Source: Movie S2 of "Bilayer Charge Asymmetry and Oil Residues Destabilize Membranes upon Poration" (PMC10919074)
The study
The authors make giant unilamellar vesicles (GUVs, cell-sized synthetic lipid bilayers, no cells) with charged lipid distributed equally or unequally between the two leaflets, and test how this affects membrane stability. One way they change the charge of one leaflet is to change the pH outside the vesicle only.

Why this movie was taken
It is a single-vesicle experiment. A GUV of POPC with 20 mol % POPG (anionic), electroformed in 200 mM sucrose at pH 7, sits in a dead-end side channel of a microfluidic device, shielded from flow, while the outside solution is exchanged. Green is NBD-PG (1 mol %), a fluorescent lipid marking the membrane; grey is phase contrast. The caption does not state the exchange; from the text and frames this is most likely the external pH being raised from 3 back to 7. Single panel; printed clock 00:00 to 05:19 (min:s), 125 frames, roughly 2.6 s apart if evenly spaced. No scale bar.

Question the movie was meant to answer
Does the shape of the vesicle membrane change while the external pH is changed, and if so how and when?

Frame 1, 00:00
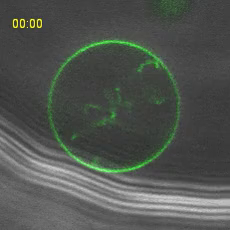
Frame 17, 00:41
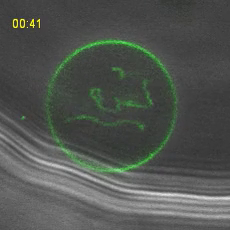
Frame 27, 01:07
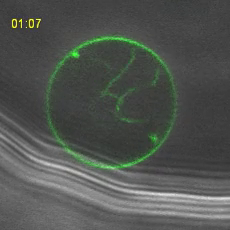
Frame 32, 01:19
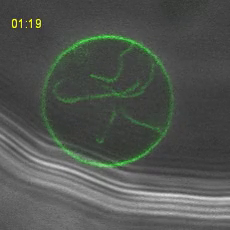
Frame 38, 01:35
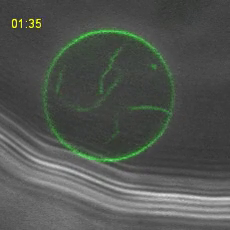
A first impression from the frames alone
Inward tubes become smoother and seemingly stiffer well before most of them leave view. Seen: up to about 00:30 the strands are blurred and tightly kinked. From about 00:54 they run straighter, and by 01:19-02:06 they form broad arcs and loops, while the total tube length in focus is still high until about 01:40. Established: a fluid membrane tube's persistence length rises with its radius and bending rigidity. Inference: the tubes may widen as the leaflet asymmetry weakens, so tube flexibility could serve as an early, sub-resolution readout of spontaneous curvature, ahead of retraction. A necklace-like to cylindrical transition would look similar. Higher tension, less crowding or slower motion during the scan are rival explanations.

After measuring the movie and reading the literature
Inner membrane tubes straighten without getting brighter
In one artificial vesicle whose outside pH was being raised, the thin membrane tubes inside changed from tightly kinked to smoothly curved within about 45 seconds, well before they disappeared, yet they carried no more fluorescent membrane per unit length, so simple widening is an unlikely cause.

This is one vesicle, without a repeat or constant-pH control, and tube radius cannot be resolved; the cause is therefore untested. Inward tubes are the visible sign that the leaflets prefer different areas. At external pH 3 the outer PG is protonated and takes less room, and the SI caption confirms that the movie follows the return to pH 7. The first reader saw tubes become smoother long before they vanish, and proposed that they widen.

The smoothing is real. Strands are zig-zag and clumped until about 00:30 and form long arcs after about 01:05. Tangent correlation over 1.25 um is below 0.90 in 10 of 11 measurable frames up to frame 12, and at or above it in 23 of 24 frames from 19 to 42. The rise holds in nine of nine tracing settings and corresponds to roughly 2.5-5-fold in apparent persistence length. It is nearly complete by 00:46, earlier than first described, while traced length is still high.

Widening fails its own test. A fluid cylinder that stiffens by widening must carry more membrane per length; Barooji and colleagues showed the two are proportional. Here fluorescence per length relative to the rim stays at 0.41-0.44 through frame 54, whereas a 1.5-fold brightening would have read 0.63. Thick bodies appear only later, and even then thin filaments stay near 0.4-0.7. Rising tension is unlikely: the outline keeps its size and later becomes floppy.

Several results weaken the finding. Early kinks are stronger along the slow scan axis, and horizontal chords are normal in 5 of 10 early frames. One lower tube is smooth early on. A fourfold rescaling of brightness nearly removes the early-late difference. A scan simulation helps to separate motion from softness: moving stiff tubes lose only vertical correlation, while flexible moving tubes match both early values. So frames 1-12 seem to hold truly softer tubes that also move; by frames 13-18 the remaining kinks could be motion alone.

The early tubes then look softer than their membrane content predicts. A beaded or folded state relaxing into cylinders would fit if spontaneous curvature halves meanwhile, but no beads are seen and the expected order from theory may be the reverse.

The source paper reports tube suppression and outward budding, not flexibility. Movie S1 shows no traceable tubes. The deciding experiment is fast-scanned tubes at constant pH 3 and during exchange, with STED to look for beads.

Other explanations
(1) Line-scan distortion and tangling of moving tubes as the sole cause, about 20%. For: early direction dependence, clumped blurred strands, 5 of 10 early frames with normal horizontal chords. Against: simulated motion did not lower horizontal correlation; frame-to-frame correlation is not lower early (0.53 vs 0.36-0.49); simulated crowding had no effect. Scan speed for this movie was not found in the passages searched.
(2) Different tubes entering focus, about 15%. For: one lower tube is smooth from early on. Against: upper segments alone rise 0.64 to 0.93 and 11-25 px segments 0.66 to 0.92. Tubes cannot be followed individually at 2.6 s.
(3) Uniform cylindrical widening in frames 1-54 (first reader), about 7%. For: thick bodies appear later, frames 57-80. Against: flat brightness per length.
(4) Rising tension, about 4%. Against: radius steady (mean 63.8-64.4 px), contour modes not clearly falling, outline floppy later.
(5) pH-dependent bending rigidity, about 3%: a several-fold change would be needed (inference). 
Within the remaining real-softness case, about half is necklace or folding and half an unidentified relaxation of an out-of-equilibrium state.

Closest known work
Nearest, opened: PMC4956757 (Barooji 2016). Same two measurements on inward tubes in vesicles; both scale linearly with radius. It is a static comparison; left as new here is a change in time, in one vesicle, in which stiffness rises without the brightness ratio. PMC6081385 (Steinkuhler 2018, opened): PG vesicles, inward tubes under 200 nm; after 26 h, as asymmetry fades, deflation gives floppy vesicles or much thicker tubes; flexibility not measured in what I read. PMC8564416, PMC6096984, PMC11214096 opened by keyword: nothing on tube flexibility over time in the passages returned. Liu et al. 2016 ACS Nano on flexible nanotubes is cited by two of the opened papers but could not be opened; it is the likeliest place for overlap on necklace and cylinder forms.

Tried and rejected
The first circle fit failed in frames 38 and 40 and traced the rim; refitted by tracking the centre. Segment kinkiness against brightness: no relation (rho 0.02). Crowding, threshold, segment length, bleaching (ratio to rim) and brightness bias from kinks were tested and do not explain the result. Scan motion was simulated: it explains the vertical part of early kinkiness but not the horizontal part. Brightness unevenness as a test for beads was dropped as underpowered. Frames 55-62 were not used for stiffness because few filaments remain.

